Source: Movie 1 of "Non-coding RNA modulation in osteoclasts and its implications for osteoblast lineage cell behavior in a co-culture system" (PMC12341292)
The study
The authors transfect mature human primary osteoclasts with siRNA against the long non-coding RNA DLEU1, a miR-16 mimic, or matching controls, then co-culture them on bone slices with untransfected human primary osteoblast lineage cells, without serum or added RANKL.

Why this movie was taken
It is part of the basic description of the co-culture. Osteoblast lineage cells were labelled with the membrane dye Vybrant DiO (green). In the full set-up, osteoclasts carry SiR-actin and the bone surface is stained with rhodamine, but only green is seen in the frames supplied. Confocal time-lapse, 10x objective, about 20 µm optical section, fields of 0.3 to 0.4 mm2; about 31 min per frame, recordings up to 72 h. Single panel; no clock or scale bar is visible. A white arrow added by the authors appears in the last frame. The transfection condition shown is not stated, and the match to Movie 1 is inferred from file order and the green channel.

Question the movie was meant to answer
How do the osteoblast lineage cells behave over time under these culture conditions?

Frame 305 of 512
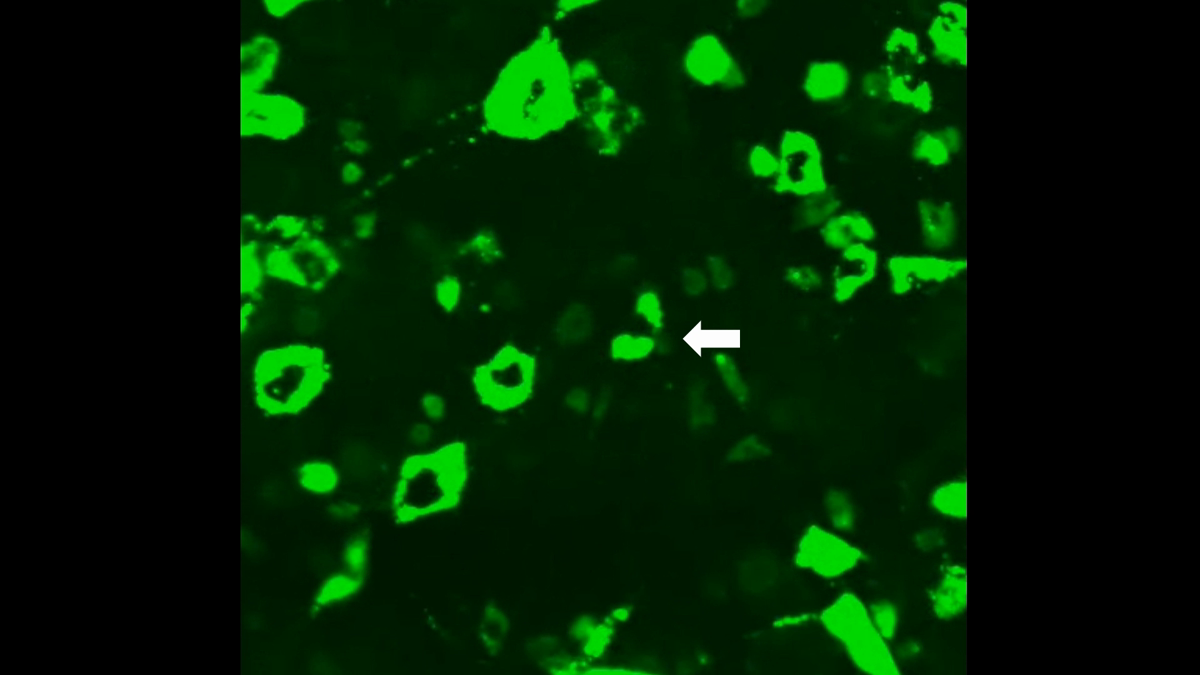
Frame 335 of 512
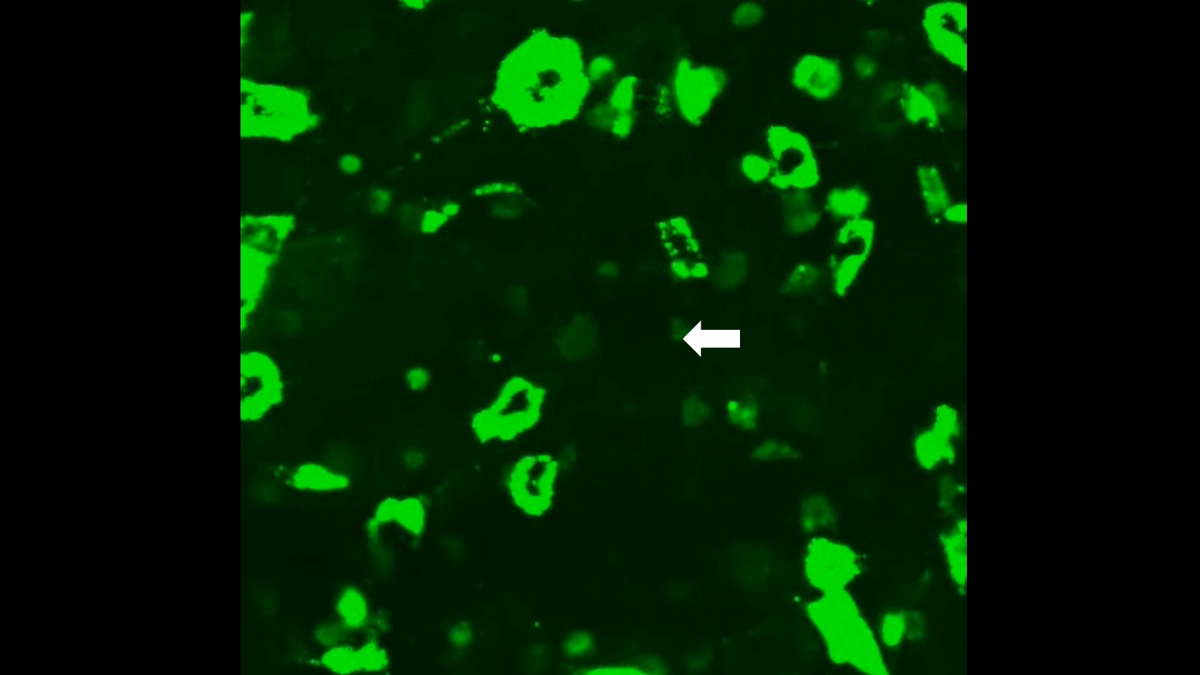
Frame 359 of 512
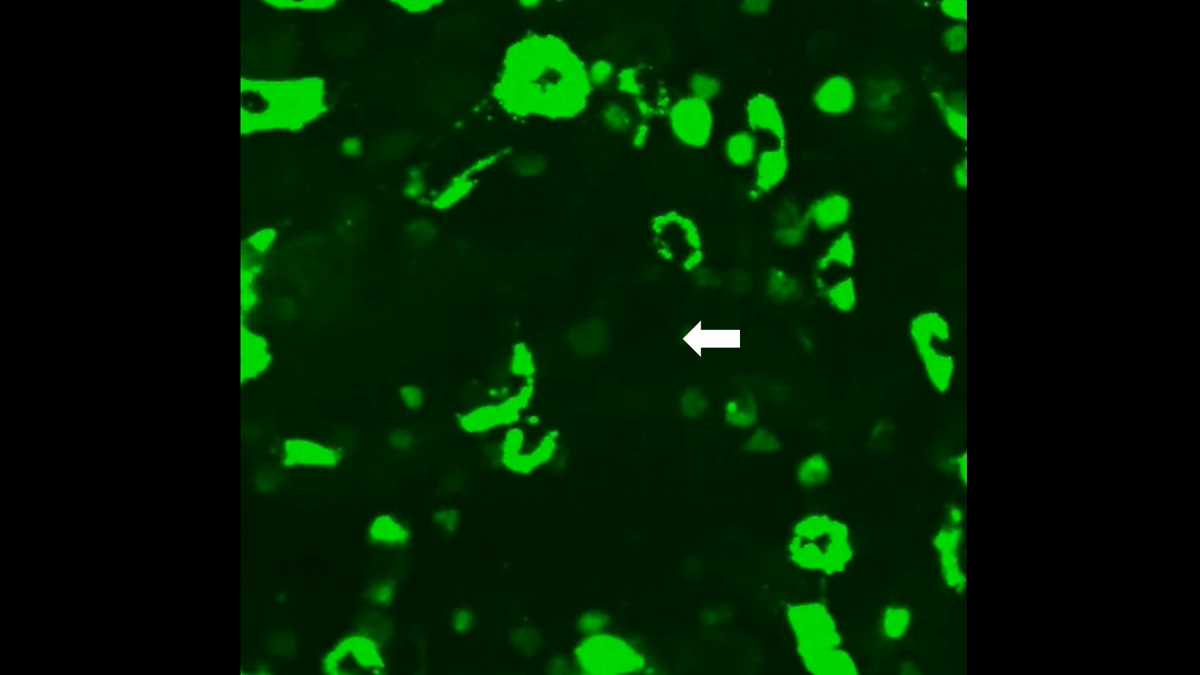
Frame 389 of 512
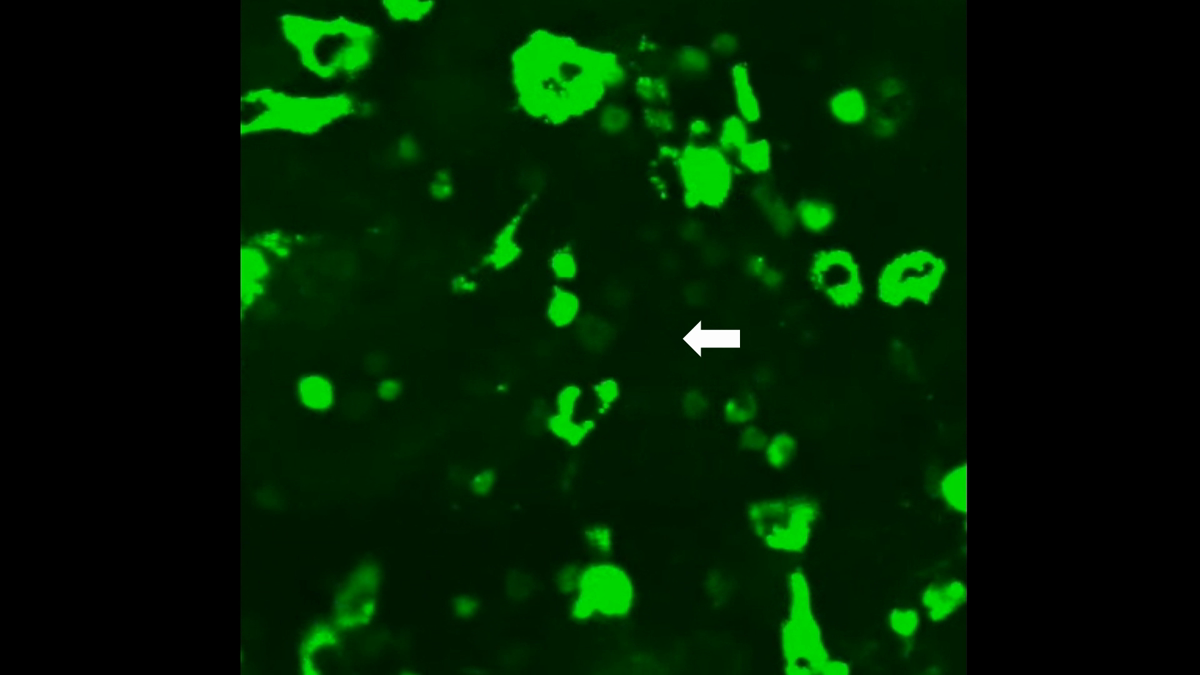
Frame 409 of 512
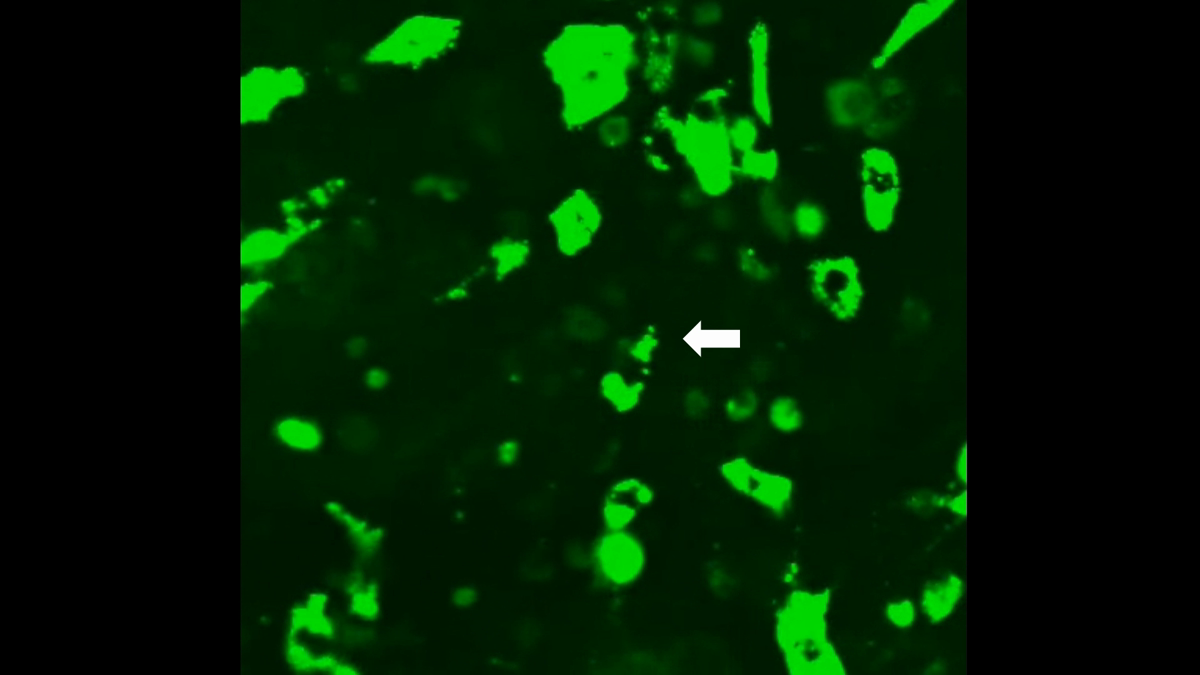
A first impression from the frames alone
One bright-dim cell pair stays together for about 16 h while most other contacts last an hour or two. Seen: from about frame 305 a compact, strongly DiO-labelled cell sits beside a dim, smooth, weakly labelled body. They remain neighbours in every sampled frame to 496, roughly 32 image intervals at six movie frames and 31 min each. Around them, rings open, straps divide and cells leave. At frames 359-365 a dim extension of the weak body reaches the bright cell. By frame 511 the dim body has almost gone. A dim body at this site can be followed back to about frame 129, under the breaking cluster, where the earlier notes place an actin-rich cell that is probably an osteoclast. Inference: this may be a stable contact between an osteoblast lineage cell and an osteoclast (or its remnant), with slow membrane exchange, and an exception to the touch-and-recoil rule. Two poorly adherent, immobile cells lying side by side would look the same.

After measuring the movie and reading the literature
Two neighbouring bone-culture cells stay close for hours
One brightly dyed bone-forming cell and a faint body stay close for about 20 hours, but they are visibly joined for only part of that time, and shuffling the positions of the faint bodies gives a run this long about one time in ten.

The claim is that one osteoblast-lineage cell kept a faint partner for 16 h while neighbours touched and parted, perhaps in stable contact with an osteoclast. The decisive tests of identity and membrane contact (nuclei, a lineage marker, depth) cannot be run here, and the test of continuous contact came out against it.

The pair itself is real: one pair, one field. Over 85 distinct images about 31 min apart, the two bodies stay within 20 pixels for images 43-80, about 20 h. But within the claimed window a dye bridge joins them in only 18 of 29 usable images; it is missing at image 57 and from image 72 on, while the gap widens. The longest bridged run is about 7 h, and in a 20 µm section even that is not proof of membrane contact.

Duration alone barely sets the pair apart. Typical bright-dim runs last 3 images, the same as in shuffled data. Three other runs last 22-31 images, one of them this same faint body beside the ring cell. Displacing faint tracks at random gives a run of 38 or more in 10.5% of trials. Speaking against pure chance, two runs reach 30 images where 0.45 are expected, and the null is rough.

Movie 3 proved to be the same field in three channels, matched image by image up to image 61. By eye, a strongly actin-labelled cell enters the cluster at images 20-34, where the faint body emerges; at images 44-56 an actin outline surrounds the faint body and extends round the bright one, then breaks up, leaving an actin cap on the bright body. This shows an actin-rich cell at the site; osteoclast lineage is my inference. The faint body's own actin is only moderately high among faint bodies, and its red signal is ordinary. SiR-actin also stains osteoblasts somewhat.

Membrane exchange is untested in the bright cell, which is clipped, and unsupported in the faint one, whose signal falls and then rises. The faint body does not fade slowly: it blurs within one interval at image 83 with global sharpness unchanged, suggesting loss of focus or lysis.

The paper cites Movie 3 for close osteoblast-osteoclast interaction without describing this pair. The nearest opened study, PMC12266958, already times such associations in almost the same culture and reports osteoblasts staying with stagnating osteoclasts. What remains is one long-lived neighbour pair with intermittent optical contact, probably ordinary crowding round an actin-rich cell; the cause is untested.

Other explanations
1. Specific stable osteoblast-osteoclast contact with membrane exchange (about 12%). For: actin round the dim body, dim tongue at img 59-61, two unusually long runs. Against: bridge missing in 11 of 29 images, no steady dye gain, actin in the dim body only at rank 0.42-0.80 of the 18-22 dim bodies in each image, no actin channel after img 61.
2. DiO-labelled osteoblast material inside, or lying under, an actin-positive cell (about 15%). For: apparent shared outline, actin cap, smooth texture, some red signal in both. Against: no depth data; a 20 µm section can overlay cells; red rank of the dim body is only 0.39-0.67, i.e. ordinary (bright body 0.63-0.95).
3. Dim body is an osteoblast-lineage cell with little DiO, or off focus (about 18%). For: softer edge than the ring cell (0.149 vs 0.219 at img 61; 0.111 vs 0.231 at img 75), sudden blurring at img 83, another bright round cell blurs in one step at img 65-66, and SiR-actin stains osteoblasts somewhat, so actin does not prove osteoclast. Against: nearly as sharp as its bright partner (0.149 vs 0.163; 0.111 vs 0.131).
4. Repeated-frame or display artefact: rejected for the pair's existence (85 distinct images; both bodies also in movie 3), but clipping does block dye measurement in the bright body.

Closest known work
PMC12266958 (opened), nearest: almost the same human co-culture (DiO, SiR-actin, rhodamine bone, 10x, 20.2 µm section, 72 h). Same: osteoclast-osteoblast associations are timed by frame, and osteoblasts stay as long as a stagnating osteoclast remains. Differs: timed per resorption cavity, not for a bright-dim pair. It also says SiR-actin stains osteoblasts somewhat.
PMC5775424 (opened): mouse intravital imaging at 30 min intervals over 8 h, contact number and duration; contact is spatiotemporally limited. Differs: in vivo, reporters.
PMC4175751 (opened): DiO passes between co-cultured stem and cardiac cells within 4-20 h. Differs: cell types.
PMC7181839 (not opened, abstract only): zebrafish osteoclasts take up osteoblast vesicles. PMC11300627 (not opened, abstract only): macrophages clear apoptotic osteoblasts.
Left as new: only the description of this single pair.

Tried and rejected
Unstitched tracking fragments (median track 2 images, median run 1), so short contacts there are partly a tracking effect; stitched tracks were used instead. Actin and red ranking did not single out the dim body. Dim-intensity trend showed no consistent direction. Bridge values at img 50, 55 and 56 dropped because the bright body merges with a lower cell; the negative troughs at 55-56 are therefore not used. A small dim control body at img 78-84 was contaminated by neighbours and is not relied on.

